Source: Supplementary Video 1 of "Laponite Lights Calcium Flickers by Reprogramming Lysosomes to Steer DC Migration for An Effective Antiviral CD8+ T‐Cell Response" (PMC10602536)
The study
The authors add Laponite (Lap), a synthetic silicate clay made of disc-like nanosheets, to cultured dendritic cells (DCs, immune cells that present antigens to T cells). They test what it does to the cells and whether it could serve as an adjuvant for DC vaccines. The DCs appear to be from mice; the exact source for this movie is not stated.

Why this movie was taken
It follows live DCs in the presence of Lap, to characterise how the cells and the material interact and to choose a time point for later calcium imaging. Red: DCs (CellTracker Deep Red dye, according to the matching figure). Green: Lap labelled with FITC. Blue: nuclei. There is no separate lysosome marker among the listed colours. Single panel, confocal time-lapse. The printed clock runs from 0:00:00 to 2:24:59 over 30 frames, so about 5 min apart if evenly spaced. When Lap was added relative to the clock, and its dose, are not stated. Scale bar 10 µm.

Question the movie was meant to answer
Where is the Lap signal relative to the DCs over time, and does this change, and when?

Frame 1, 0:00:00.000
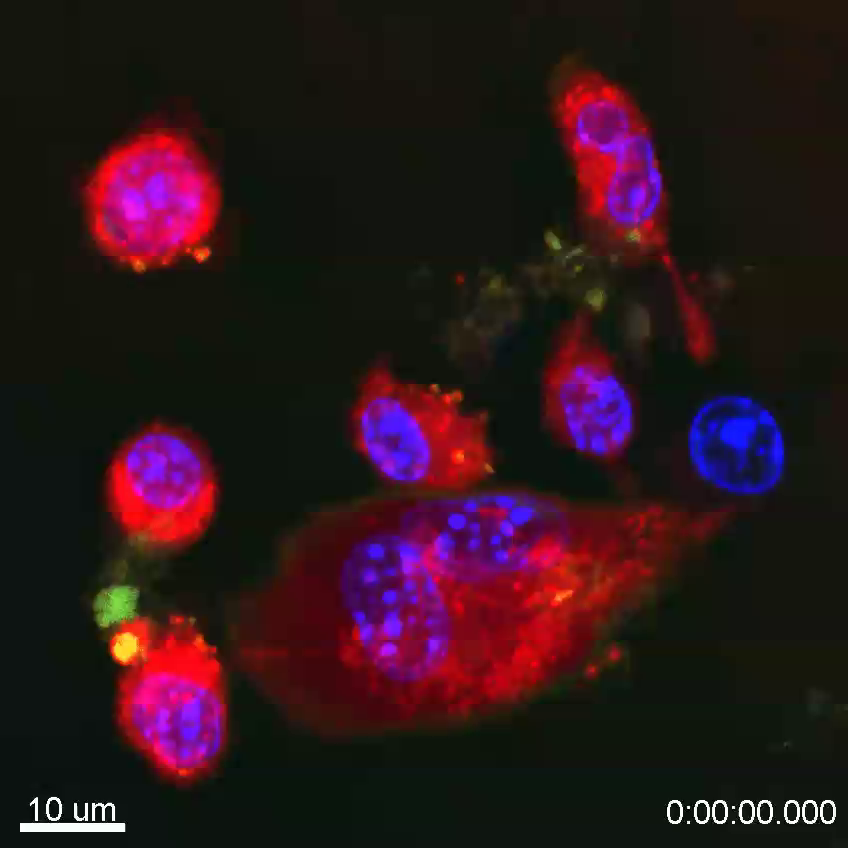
Dendritic cells constantly sample their surroundings, engulfing particles and fluid into vesicles that normally acidify and feed antigen processing. The experiment asks whether they do this with Laponite, and when. Single nanosheets, about 25 nm across, are too small to resolve, so the discrete FITC signals here must be aggregates, which the salts and proteins of culture medium tend to promote.

Much of the visible Laponite is still outside the cells: a clump about 4 µm wide sits between two rounded DCs, and fainter, looser material lies between two others. Contact has already begun, so this is not necessarily the moment of addition. Beside the clump, the lower DC bears a bulge where a compact spot gives both FITC and CellTracker signal, probably Laponite being wrapped or already enclosed, though overlap in depth could look the same. Small double-labelled puncta also dot several cell margins.

The cells are heterogeneous: compact round DCs, elongated ones with processes, and one large spread cell with two nuclei, either binucleate or two overlapping cells. Their bright chromatin spots resemble mouse chromocentres. One nucleus lacks CellTracker around it, so that cell is unlabelled or has lost its cytoplasm. FITC dims in acid, so internalised Laponite may be under-reported.

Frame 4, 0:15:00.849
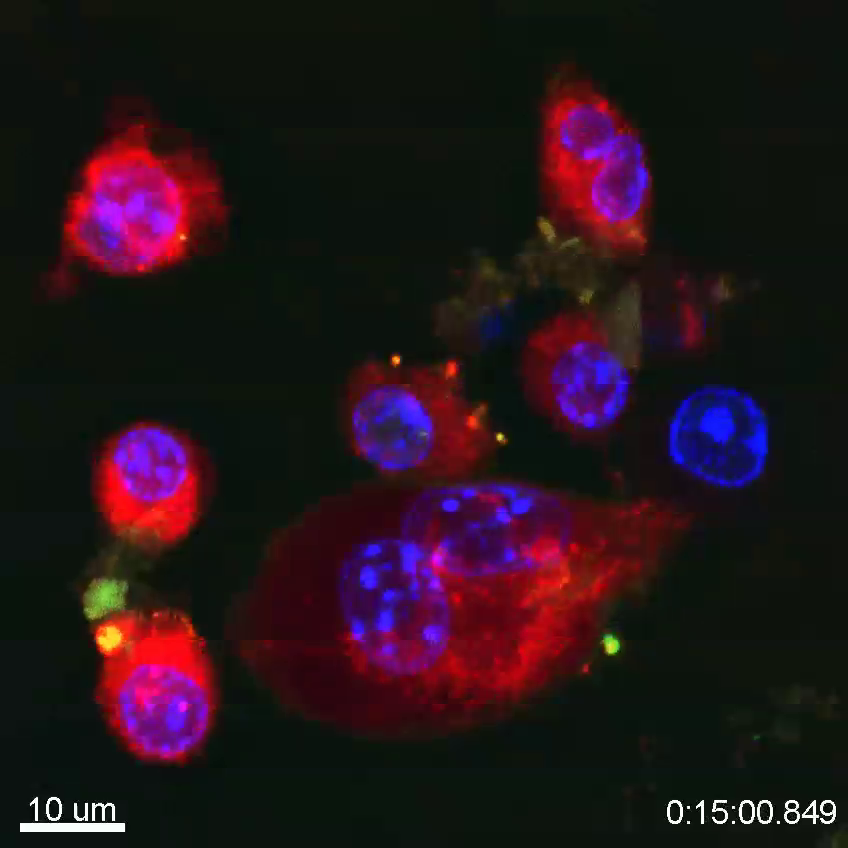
One DC is probably starting to leak, while the others still probe their surroundings and bulk Laponite uptake is not evident. In the DC with double-labelled puncta along its edge, cytoplasmic CellTracker falls by about a third in 15 min, against less than a tenth in the compact round DCs, and by 15 min its nucleus is rounder and carries a faint FITC haze with one focus. The puncta sit at the very edge, more consistent with surface binding than with deep endosomes.

The isolated round DC, which also carries rim puncta, breaks symmetry and extends ruffles and short protrusions, the actin-driven surface activity that in other DCs feeds macropinocytosis and phagocytosis. A FITC-bright spot appears at the large spread cell's margin by 10 min and persists, probably an aggregate caught from the medium. More loose Laponite also appears nearby, so settling or a focus shift could contribute.

The 4 µm clump stays outside, and the double-labelled spot beside it neither moves inward nor clearly dims, so any wrapping there is slow or stalled. The apparent process below the upper DC separates and then overlaps a nuclear signal, so it may belong partly to another cell.

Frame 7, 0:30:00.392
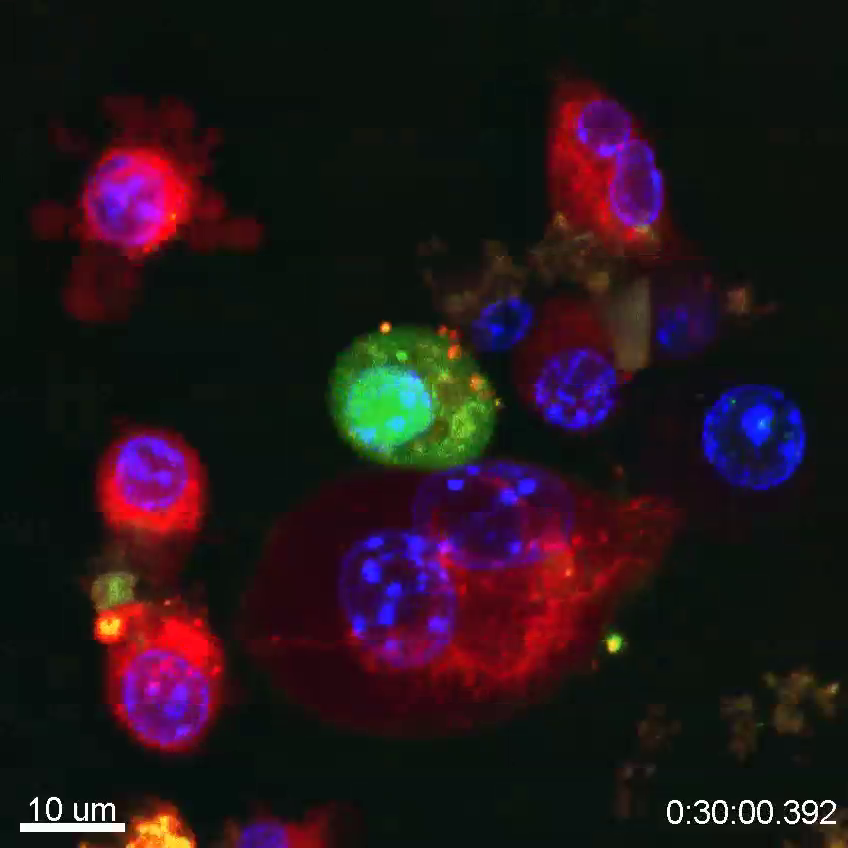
The DC with FITC-bearing puncta along its edge has probably lost membrane integrity rather than rapidly endocytosed Laponite. The faint nuclear FITC of 15 min rises steeply by 20 min and again by 25 min, then fills the cytoplasm by 25–30 min, while CellTracker keeps falling and the cell becomes a smooth, slightly swollen oval. Endocytosed particles should appear as vesicles; this diffuse, nucleus-rich signal fits a probe entering through a leaky membrane and binding inside. Intact nanosheets exceed the usual passive limit of nuclear pores, so detached FITC, smaller fragments or a damaged nuclear envelope may be involved. Autofluorescence of a dying cell is also possible. The edge puncta stay in place, so they may have triggered the damage but this does not prove it. Neighbouring DCs do not fill, although the nucleus without labelled cytoplasm gains a FITC focus at 25 min.

The isolated DC extends broad, changing lobes, either ruffling veils or blebs. A granular, strongly double-labelled body, perhaps a Laponite-loaded cell, enters the field by 25 min beside another DC. The outside clump loses FITC signal without visibly moving into the adjacent DC, while its CellTracker-channel signal holds, which a focus change alone would not explain.

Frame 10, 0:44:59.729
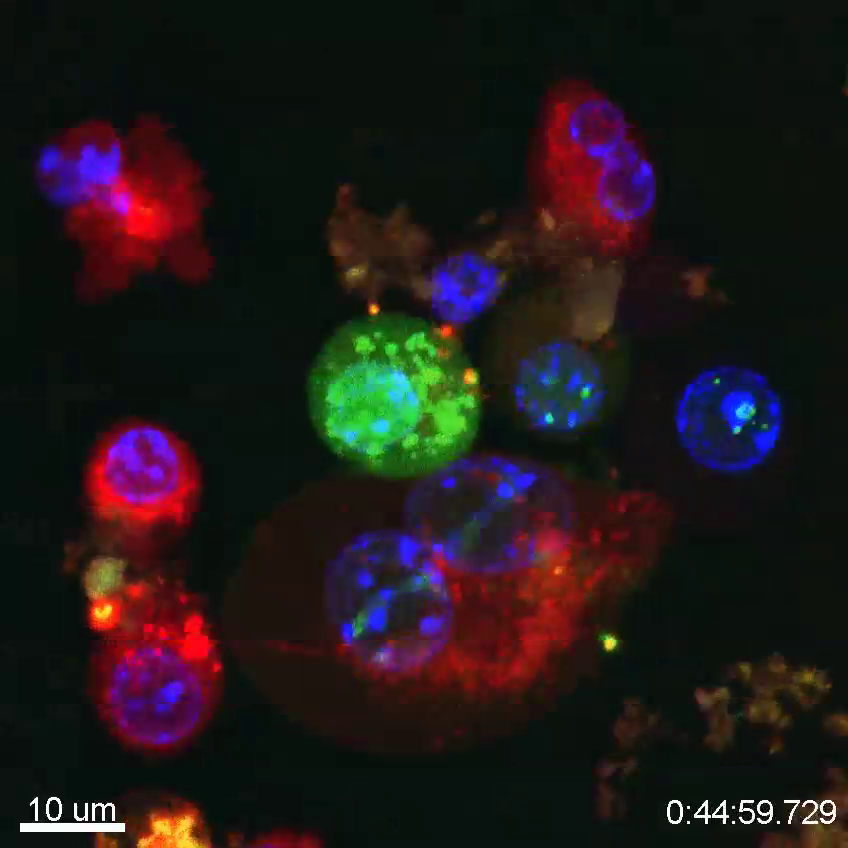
The leaky state is no longer confined to one DC. In the cell beside the pale block of material, CellTracker has been fading for half an hour; by 40 min a FITC focus marks its nucleus, and by 45 min several foci and faint cytoplasmic FITC follow. The large spread cell changes in the same window: its diffuse CellTracker gives way to weak FITC and elongated FITC-bearing structures appear between its chromocentres, possibly nucleoli. Its granular CellTracker persists, as expected if soluble contents escape and organelle-bound dye stays. Brightly labelled neighbours argue against general bleaching.

The first FITC-filled DC swells further, and its signal extends from the nucleus into cytoplasmic globules, perhaps swollen organelles binding the probe. This does not look like vesicle-by-vesicle uptake.

The isolated DC offers a better candidate for uptake: one of its rim puncta lies beside the nucleus by 35 min and then loses most FITC while keeping CellTracker-channel signal. Engulfment followed by acid quenching would do this, but so could a change in depth. The nucleus is pushed to the edge and constricted, which could reflect strong contraction, migration or blebbing death.

The DC beside the 4 µm clump concentrates CellTracker into globules as its diffuse signal dims, possibly early damage.

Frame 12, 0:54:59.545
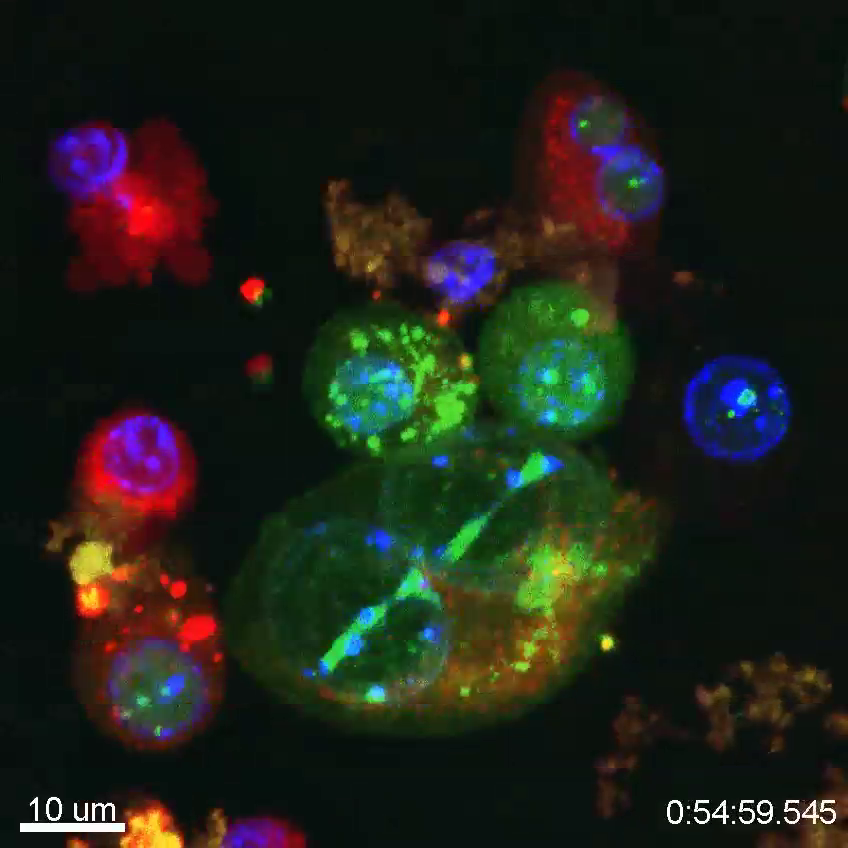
Loss of the permeability barrier is spreading cell by cell, each following a similar sequence: FITC enters the nucleus, then cytoplasmic signal builds. The DC beside the pale material fills and swells slightly. In the large spread cell, faint FITC at 50 min becomes strong by 55 min. Its nuclei balloon and the chromatin stain thins, probably because water enters as the envelope weakens. The elongated intranuclear structures, probably nucleoli, brighten, and FITC now decorates the granular cytoplasm, suggesting binding to exposed proteins or organelles more than fresh endocytosis.

The DC beside the clump and the one with the two-lobed nucleus gain nuclear FITC and foci by 55 min as CellTracker fades, supporting the earlier suspicion of damage in the former. The first-filled DC loses diffuse FITC but keeps globules, so a bound pool outlasts the soluble one.

The isolated DC and one round DC still exclude diffuse FITC. Laponite toxicity is plausible, but light damage is not excluded. The clump brightens in place in both channels at 55 min, a step that focus could explain. Up to 50 min its FITC had fallen by about a quarter while its CellTracker-channel signal rose by over a third, which suggests dye or dye-labelled protein collecting on the clay.

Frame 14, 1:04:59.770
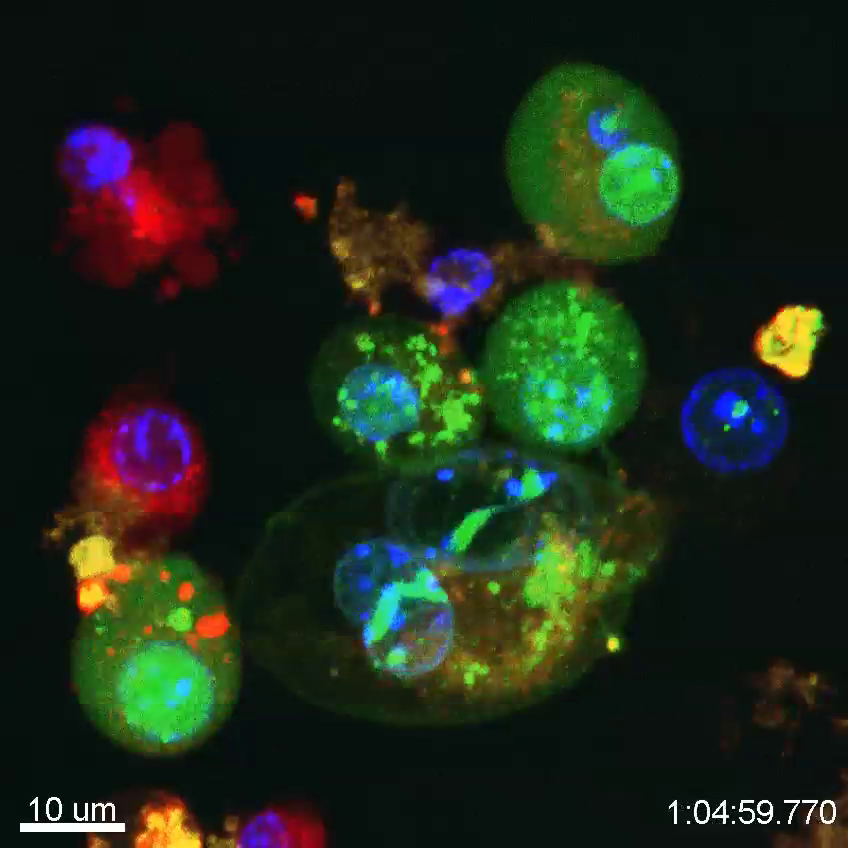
Two more DCs complete the sequence from leaky nucleus to filled cell, within about 10 min. The DC with the two-lobed nucleus fills with FITC in both nucleus and cytoplasm by 60 min; the one beside the clump floods its nucleus by 60 min and fills clearly by 65 min. Both swell and lose diffuse CellTracker. The clump remains outside, so filling did not require engulfing it; CellTracker-rich globules persist, fitting retained or bound dye.

The DC beside the pale material converts diffuse FITC into many puncta, repeating the first-filled cell's course, probably through binding to organelles or proteins. The pale block itself is no longer visible as the swollen cells close around its place.

In the large spread cell, one ballooned nucleus collapses between frames into a smaller, folded form and its presumed nucleolus bends, probably because the envelope ruptured and released pressure. Diffuse cytoplasmic FITC then fades while granular signal stays.

A second granular, double-labelled body drifts in by 60 min and reaches the nucleus that lacks labelled cytoplasm; it shows no nucleus of its own.

The isolated DC still excludes diffuse FITC, but its lobes round up and its chromatin looks more compact, now favouring blebbing, possibly apoptotic, over ruffling.

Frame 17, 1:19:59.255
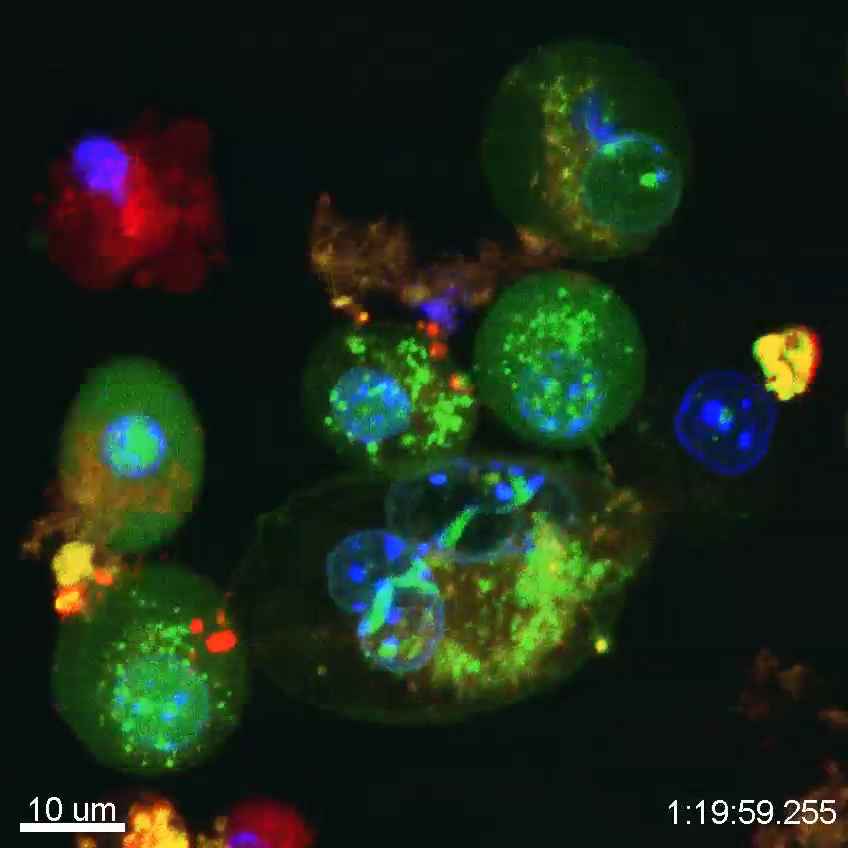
The round DC above the clump, one of the last sealed cells, now loses its barrier, and here blebbing comes first. A small bleb on the side opposite its loose Laponite, present at 1:00, is a broad CellTracker-bearing balloon by 1:10, probably where membrane has detached from the actin cortex; the first faint FITC focus shows in the nucleus in the same frame. By 1:15 FITC enters the bleb and floods the nucleus as CellTracker fades; by 1:20 the cell is a filled oval. Its nucleus shrinks instead of ballooning, so nuclear swelling is not obligatory.

The DC below the clump swells further, and by 1:15 its strong nuclear FITC begins to give way to puncta in nucleus and cytoplasm, while several CellTracker globules disappear. In the two-lobed DC, nuclear FITC falls to one persistent focus, perhaps nucleolar, as perinuclear granules brighten. Both fit redistribution to binding sites after entry.

Between 1:15 and 1:20 an unlabelled cell's nucleus beside the loose Laponite loses about half its visible area and compacts, as in a dying cell, unless it left focus.

The isolated DC still blebs but its body excludes FITC, so blebbing alone does not mean leakage. It carried double-labelled puncta from the start, so it is no Laponite-free control. The clump remains outside.

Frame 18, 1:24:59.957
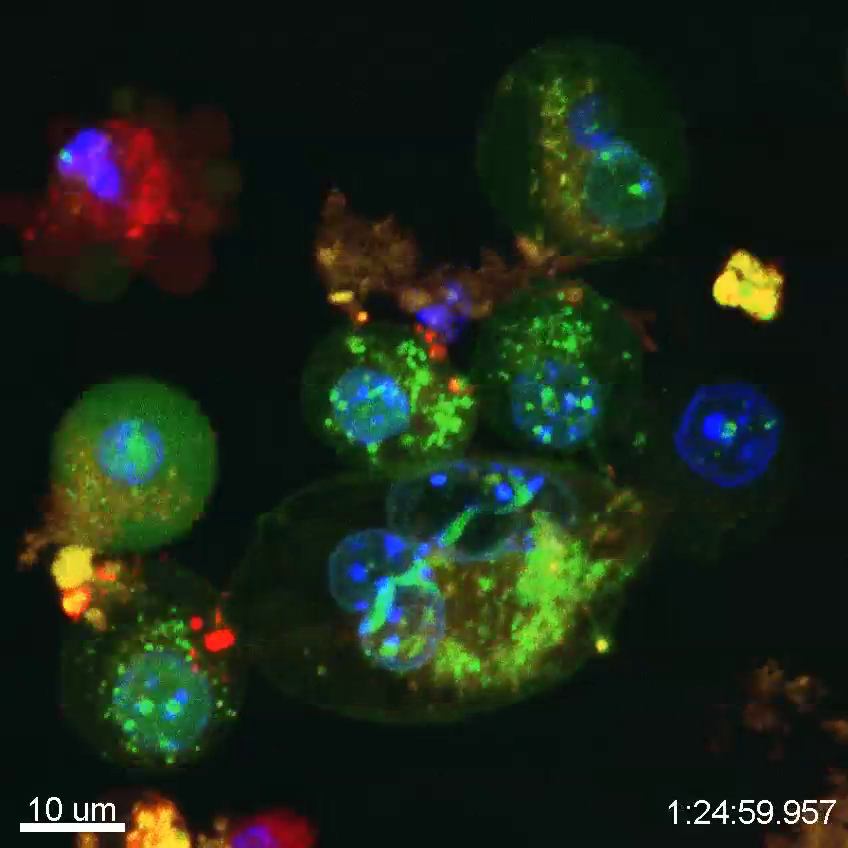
The isolated DC, the last clearly sealed one away from the field edge, is probably starting to fail. Several outer blebs have lost most of their CellTracker and carry faint FITC, and a FITC focus appears at the nuclear edge, while the cell body keeps granular CellTracker. Blebs may leak first if a narrow neck or resealing isolates them. This cell has borne only a few small Laponite puncta, far less than its neighbours, so a lower dose could explain its late leak, but its timing cannot separate contact from light damage.

The DC above the clump swells from oval to round and stays filled. Meanwhile the DCs below the clump and beside the former pale material lose diffuse cytoplasmic FITC within this interval, leaving puncta and sharper intranuclear foci. The bright neighbour argues against bleaching. Since the diffuse signal had exceeded that of the dark medium, the probe was probably bound to soluble proteins that now escape through larger membrane lesions.

The second double-labelled body leaves the unlabelled cell and shifts about 8 µm, still without a visible nucleus, so a loose aggregate or cell fragment seems likely. The first such body stays at the field edge beside the CellTracker-bright DC.

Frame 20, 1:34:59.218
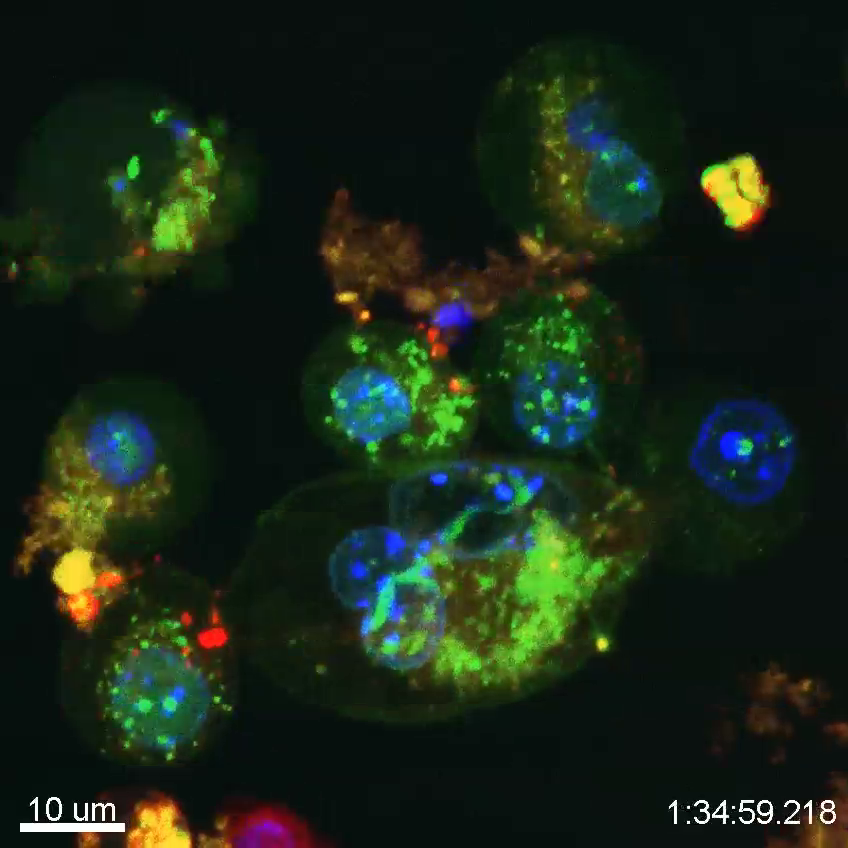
The isolated DC now fails completely, confirming the leak suspected from its blebs. By 1:30 it loses diffuse CellTracker and balloons as faint FITC fills it; by 1:35 the balloon widens and dims while bright FITC granules gather to one side, so entry and redistribution take about 10 min, among the fastest here. The compact nuclear signal breaks down to small remnants beside FITC foci, probably because chromatin swells or degrades, though the nucleus may also have left focus. This ending favours lytic death, perhaps secondary to apoptosis.

The DC above the clump loses most of its diffuse FITC over the same 10 min but keeps granules, repeating the pattern of fill, escape and bound remainder. Its nuclear FITC also falls. Cells that leaked earlier barely change, as expected once soluble contents are gone.

A CellTracker-bright cell at the field edge, near a Laponite aggregate, still looks sealed, so proximity and shared imaging do not kill every DC at once. The clump is still not engulfed.

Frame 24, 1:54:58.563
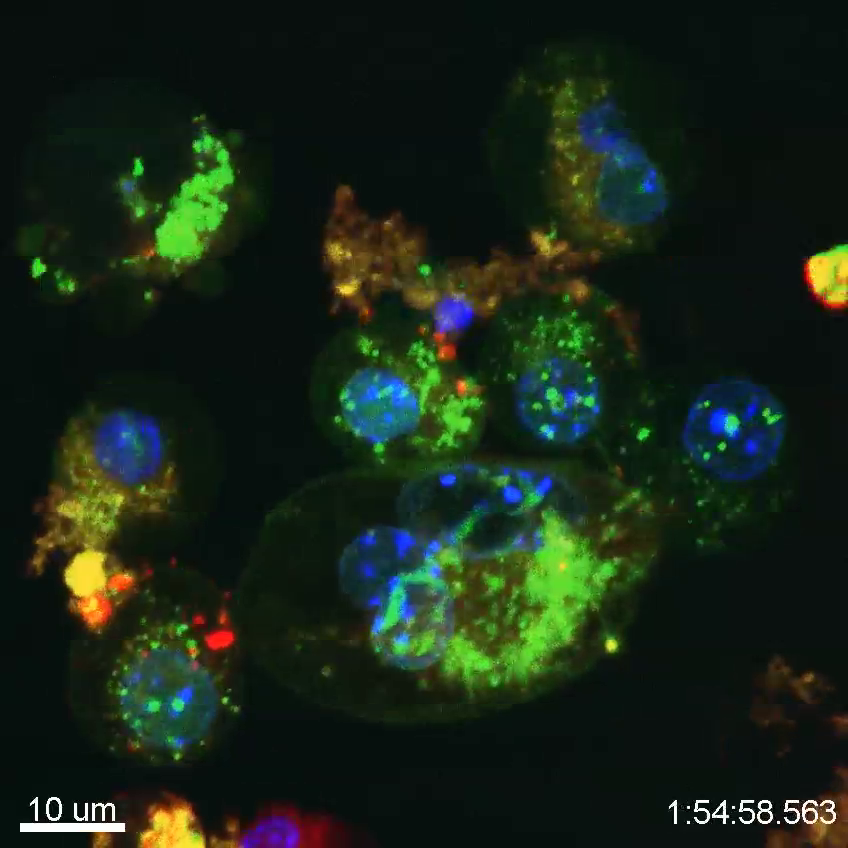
The DCs are now mostly open, dead-looking remnants, and the probe keeps settling onto what the broken membranes left behind. In the isolated DC, granular FITC builds into a dense mass over about 15 min while the surrounding balloon dims and the total barely changes. Continued redistribution onto collapsed organelles or protein is likely, although compaction or FITC brightening as acidic compartments neutralise could add to it.

The long-permeable cell without CellTracker had not lost its cytoplasm, as I once allowed: a faint cell-shaped FITC haze had formed around its nucleus by 1:35, and between 1:40 and 1:45 FITC puncta appear in it, with more foci inside the nucleus, then stay. Its nucleus shifts and changes outline in the same step, so a change in depth may explain part of this.

In the DC above the clump and the two-lobed DC, nuclear FITC declines, so some binding is reversible.

The second double-labelled body tumbles and drifts out of the field, supporting loose debris or aggregate; the first remains beside the CellTracker-bright edge cell, which still excludes FITC. The clump remains outside.

